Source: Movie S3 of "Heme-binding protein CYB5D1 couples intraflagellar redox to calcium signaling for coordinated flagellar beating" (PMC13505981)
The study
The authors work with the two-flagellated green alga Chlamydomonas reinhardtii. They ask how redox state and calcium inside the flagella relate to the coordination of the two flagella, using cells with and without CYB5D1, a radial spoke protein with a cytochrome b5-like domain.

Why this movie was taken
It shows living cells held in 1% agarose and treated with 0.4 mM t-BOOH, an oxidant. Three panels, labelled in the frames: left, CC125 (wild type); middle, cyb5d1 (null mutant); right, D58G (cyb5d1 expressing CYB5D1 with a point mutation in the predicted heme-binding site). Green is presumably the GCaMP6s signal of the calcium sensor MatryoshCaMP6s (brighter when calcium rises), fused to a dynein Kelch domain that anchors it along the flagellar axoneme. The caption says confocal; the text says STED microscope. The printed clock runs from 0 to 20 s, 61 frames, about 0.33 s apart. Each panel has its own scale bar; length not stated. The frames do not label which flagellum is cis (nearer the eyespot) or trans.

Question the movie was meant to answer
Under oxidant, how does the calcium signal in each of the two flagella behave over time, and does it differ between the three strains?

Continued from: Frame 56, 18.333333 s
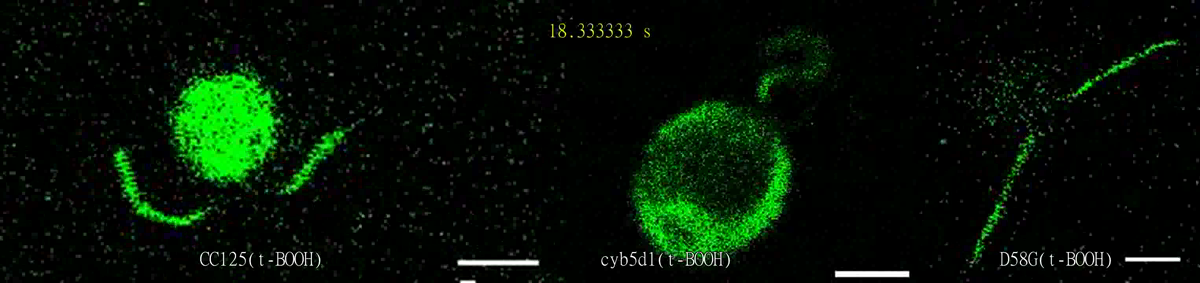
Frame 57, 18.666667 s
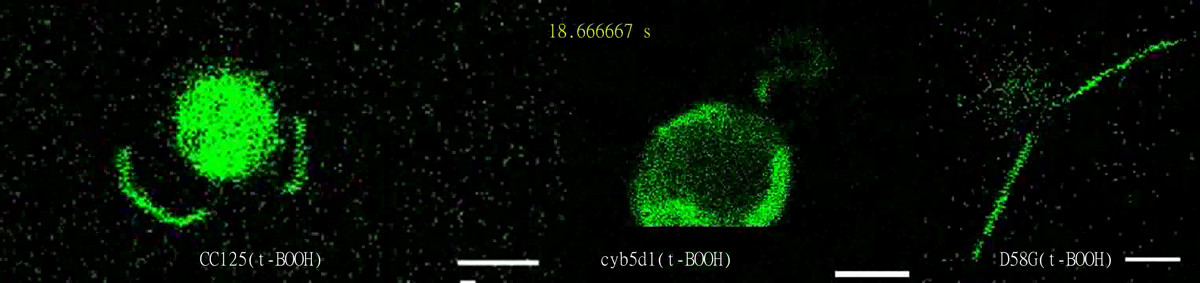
The cyb5d1 flagellum that fired at 17.67 s is losing its calcium signal again, with no answering rise in its partner. The hook has dimmed along its length to about half of its peak by 18.67 s, most persistent near its base, so the mutant is heading back toward a shared low-calcium state. Entry has probably stopped or slowed after a weak influx, leaving removal and sensor unbinding; the fall is slower than most earlier ones. The body outline also shifts slightly and parts of its rim sharpen, so tilt could affect the fade. The mutant's body is cut off along a straight line because that scan is incomplete, not because the cell has lysed; the flagella lie in the part that was scanned.

In wild type, one flagellum swings in beside the body and curves around it, while its partner largely keeps its bend. Both stay lit though patchier, the start of another dip in their common bend cycle, without a calcium split.

The D58G flagella both remain lit, changing no more than their usual flicker.

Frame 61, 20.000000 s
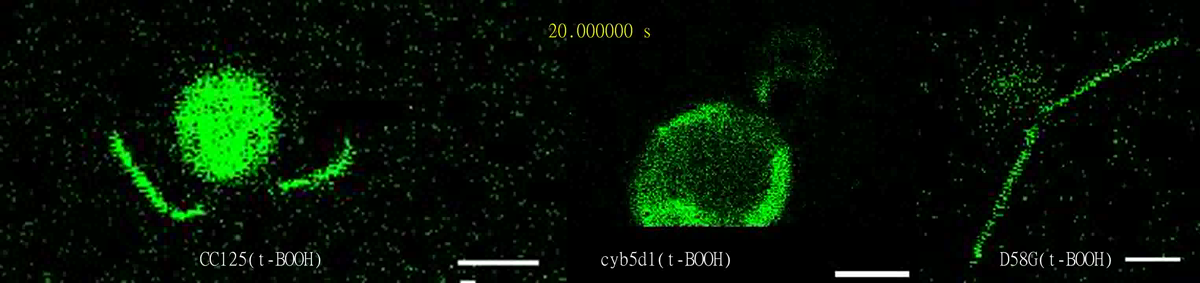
The wild-type flagella end as they began, motile and both carrying calcium signal. The flagellum folded beside the body reopens from its base at 19.0 s, with its distal part still bent, then flattens by 19.33 s. Its partner straightens more modestly. Both thin at 19.0 s and recover together by 19.33 s, the last of about eleven shared dips spaced about 1.8 s apart. Each comes as the flagella swing, so motion through the scan or focal plane explains them better than calcium.

The cyb5d1 picture does not visibly change after 18.67 s, and the cut-off body repeats too. Its recording probably ended there with the last image held, so its final low state cannot be timed.

The D58G pair stays lit, thinning slightly by 20.0 s without a handover.

Under oxidant, then, the cyb5d1 flagella fired repeated abrupt calcium pulses on separate schedules, the D58G pair drifted apart slowly, by up to about threefold, before matching, and the wild-type pair changed together. CYB5D1 and its heme site may help keep the two flagella matched, but this is one cell per strain, this movie has no untreated comparison, and focus remains a concern.

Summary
Flagellar dyneins drive bending, and radial spokes help regulate them. The axoneme-anchored sensor reports calcium near these motors, though movement and focus also alter its signal. In wild type under t-BOOH, both flagella follow one bend cycle of about 1.8 s. Their signals dip together about eleven times (for example 9.67, 11.67 and 15.33 s) as they swing, and no lasting split follows.

The cyb5d1 flagella hold their hooks while each fires separate calcium pulses. One peaks at 0.67, 3.0, 8.0, 10.67 and 14.0 s; the other at 1.33, 3.67, about 7.67, 11.67, 15.0 and, weakly, 17.67 s. Most rises take a frame or two, and most falls lose two-thirds of the signal in 0.6-1.1 s, as abrupt influx, removal and sensor unbinding would give. Overlap of these pulses produces the split, shared-high (8.0 s) and shared-low states (5-7, 9.67-10.33, 13.33-13.67, 16.33-17.33 s). Later pulses weaken as the body rim brightens, so focus probably drifts. The image is held after 18.67 s.

The D58G flagella drift apart from about 4 s, nearly threefold by 6 s, match near 8.33 s, reverse to about threefold by 11 s, reverse again modestly after 12.67 s, and match from 15.33 s. Both stay lit.

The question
The movie answers partly. In this wild-type cell, the two flagella keep similar signals under oxidant. In cyb5d1 they repeatedly separate: one leads at 3.0, 10.67 and 14.0 s, the other at 3.67, 7.33, 11.67, 15.33 and 17.67 s, without strict alternation. D58G lies between, with slow asymmetry over seconds. This fits a role for CYB5D1 and its predicted heme site in matching the flagella.

The study's other movies show that oxidant is not required for the mutant's pulses. In the untreated cyb5d1 cell, one flagellum fires seven times in 20 s while its partner stays dim; with EGTA plus t-BOOH, both mutant flagella still pulse out of step. Wild type is steady in both, whereas one untreated D58G flagellum swings several-fold. In other work, calcium influx events in the two flagella of one cell were uncorrelated even without loss of CYB5D1 (PMC9891718), so independence alone need not be abnormal. There is one cell per strain and condition, and cis and trans are unmarked, so neither the cause nor an added effect of oxidant is established.

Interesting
1. Calcium seems to enter from different places. One mutant flagellum brightens from its outer half at 0.33 and 2.67 s and only there at 6.0 s; its partner lights at 7.33 s from base to turn, its tip only by 7.67 s. CAV2, concentrated distally, could start the first kind. Confidence is moderate for the pattern and low for the channel. Faster imaging, normalised to the sensor's calcium-insensitive fluorophore, and a cyb5d1 cav2 double mutant would test it.

2. The mutant's calcium swings while its hooks barely change; the wild-type pair bends in step while staying lit. In other work, axonemes fall quiescent near 10 micromolar calcium (PMC4415241), so the mutant's pulses might hold its motors still. Confidence is moderate for the contrast and low for the cause, because 3 Hz sampling cannot tell a slow cycle from an aliased fast beat. High-speed bright-field imaging with calcium imaging would help.

3. Four of the first mutant flagellum's five full firings are followed within a second by its partner's; the 7.33-8.0 s pair runs the other way. In the EGTA plus t-BOOH movie, all eight firings of one mutant flagellum are followed within about a second by the other's. One flagellum may trigger its partner. Confidence is low to moderate, since similar periods can keep this order by chance. Long recordings with the eyespot marked, and removal of one flagellum, would test coupling.

